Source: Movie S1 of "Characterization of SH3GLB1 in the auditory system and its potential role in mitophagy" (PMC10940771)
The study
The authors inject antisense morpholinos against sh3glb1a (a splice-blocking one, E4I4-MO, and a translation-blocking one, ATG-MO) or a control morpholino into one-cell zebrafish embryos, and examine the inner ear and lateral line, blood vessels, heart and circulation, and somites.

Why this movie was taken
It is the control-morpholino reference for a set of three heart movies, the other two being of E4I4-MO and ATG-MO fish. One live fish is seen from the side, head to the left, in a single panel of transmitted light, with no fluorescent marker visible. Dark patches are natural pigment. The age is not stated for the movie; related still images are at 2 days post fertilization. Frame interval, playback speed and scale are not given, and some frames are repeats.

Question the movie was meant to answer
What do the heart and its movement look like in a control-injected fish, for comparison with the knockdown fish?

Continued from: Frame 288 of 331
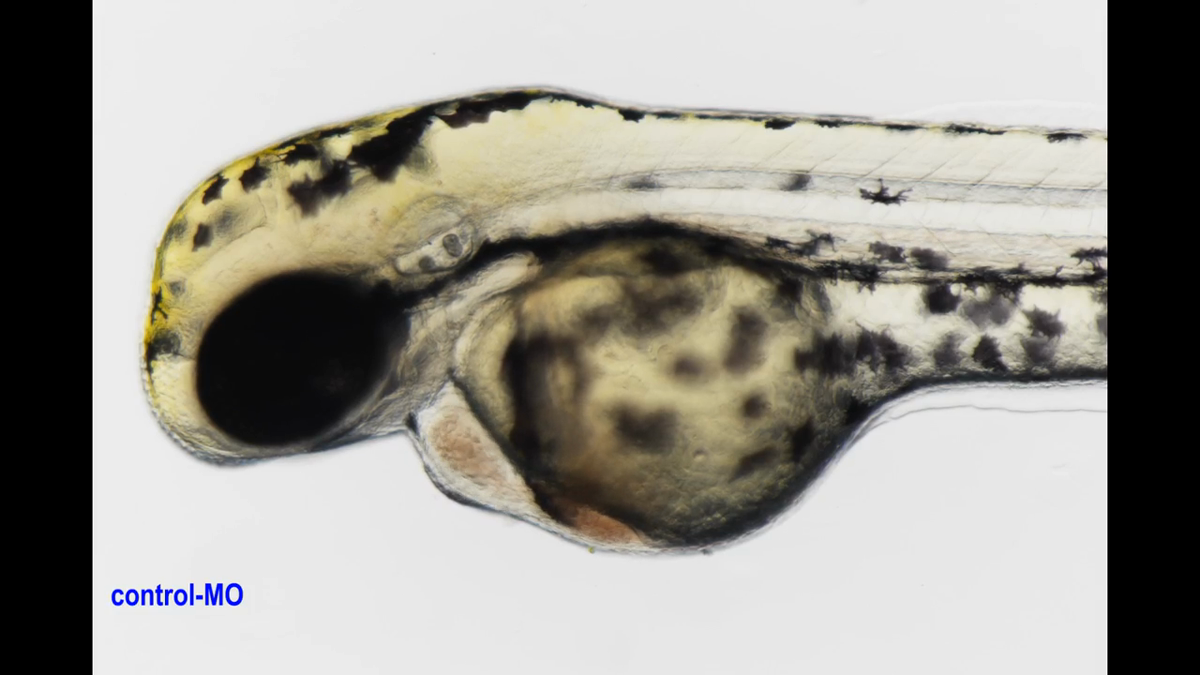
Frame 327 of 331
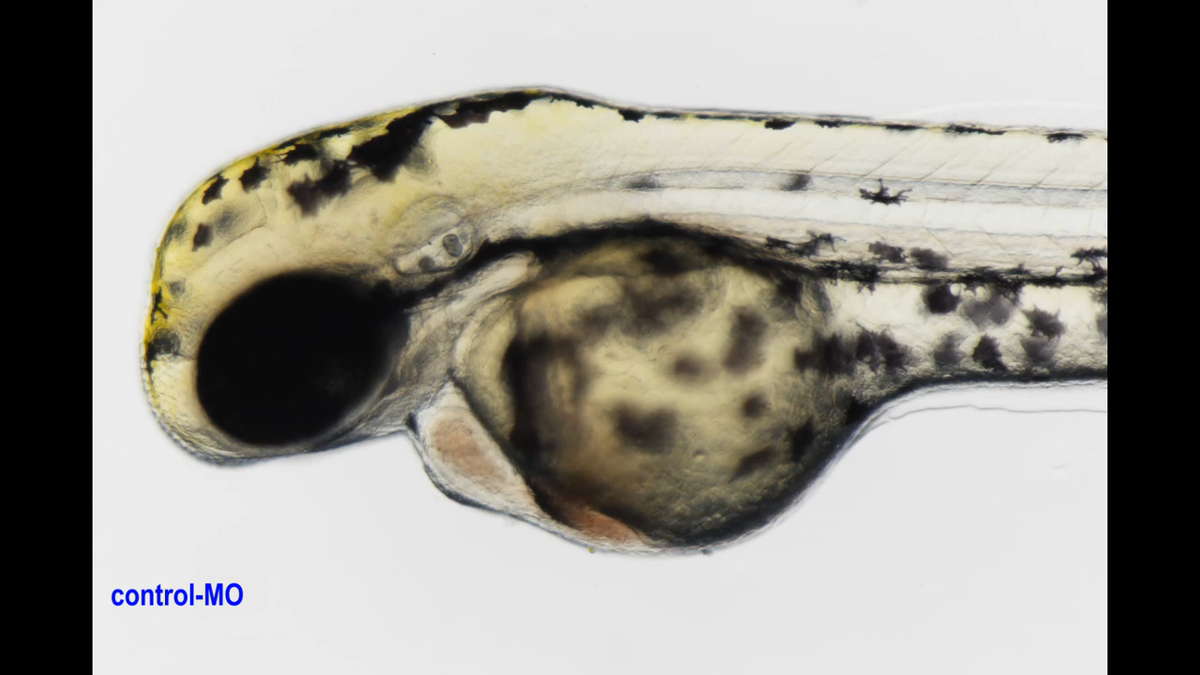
The control heart empties and refills again, and its last beats keep the same pattern. The pool is at its palest, as two faint patches, around frames 289 to 294, with both pericardial walls drawn inward. It is then full and grainy, and around 301 to 307 compact, dense and withdrawn from the venous end, almost exactly as at 226 to 231. It later fills, pales again around 320 to 325 and ends dense and grainy.

The return of the compact, headward pool supports the frame 232 reading that the atrium probably empties before the ventricle ejects. Red cells resolve only when the pool is near full, so slow flow late in relaxation also holds. The moments are too sparse to show these stages within one beat, and the direction of the cycle is still an inference.

Near the movie's end, filled size, venous reserve and the unswollen pericardium match the earlier beats. The reference for the knockdowns is thus a heart that repeatedly empties and refills in a steady rhythm without visible blood backup or edema. Absolute heart rate, valve function and mitochondrial state cannot be judged here.

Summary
The zebrafish heart draws venous blood from over the yolk through the atrium into the ventricle, which ejects it toward the gill arches. Calcium-driven cardiomyocyte contraction normally powers this sequence.

In this control fish the heart holds hemoglobin-rich blood from frame 1. The stillness to frame 7 is one held moment: the movie contains 53 distinct moments, each shown for about six frames. The pool reshapes at frame 8 and is palest, as two faint patches, near frames 63, 139, 213 and 289, with milder paling at other times. Each time it refills. Placed by phase on one steady rhythm, the moments form a closed loop: a full pool with resolved red cells, a compact pool withdrawn from the venous end, a pale pool with both pericardial walls drawn inward, and a long pool refilling. This probably shows slow-flow rest, atrial contraction, ventricular ejection and filling. The compact stage recurs throughout, including frames 226 and 301. Red cells in the trunk aorta sharpen and blur on the same rhythm, so the pulse reaches the body.

Through frame 327 the filled size, venous pool and unswollen pericardium stay similar, so inflow and output appear balanced.

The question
The movie answers partly. The control heart is blood-filled and beats repeatedly and regularly inside an unswollen pericardium, with no visible blood backup or decline.

The uneven steps in the kymograph come from sparse sampling and are not arrhythmia. A single rhythm fits from start to end, at about 15 frames per beat (roughly 22 beats), or equally well about 11 frames per beat (roughly 31), which would run the loop backward. The first is favored by the usual order of atrium before ventricle and by the aorta, where flow speeds up soon after the heart pales and then slows gradually. It is not certain: at 3 days, others found slow flow in ventricular systole and rapid flow in diastole (PMC8284633), which would suit the reverse. Heart rate, stroke volume and valve function stay unmeasured. With one fish and no knockdown shown here, any effect of sh3glb1 cannot be judged.

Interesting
1. The tissue edge bordering the yolk moves into the pericardial space when the pool is palest, and the front pericardial wall moves inward at the same time, while the ventral wall moves less. The sac may be following the heart as blood leaves it, keeping the fluid around the heart nearly constant. I am confident of the motion but not of its cause. High-speed imaging with a myocardial reporter would show whether it coincides with ejection.

2. Red cells resolve in the full heart, and in the trunk aorta mainly around the compact stage, just before or as the pool pales. Aortic flow probably slows to its minimum before each ejection. Confidence is moderate, because sharpness only indirectly reports speed. Tracking gata1-labelled red cells at high speed would test it and settle the direction of the cycle.

3. The venous pool on the ventral yolk never visibly empties, though its yolk-side edge shifts slightly with the beat. It may act as a filling reserve, buffering preload between beats. Its persistence is clear but its function is a guess. Measuring its volume and stroke volume together, while changing heart rate by temperature or optical pacing, would test it.

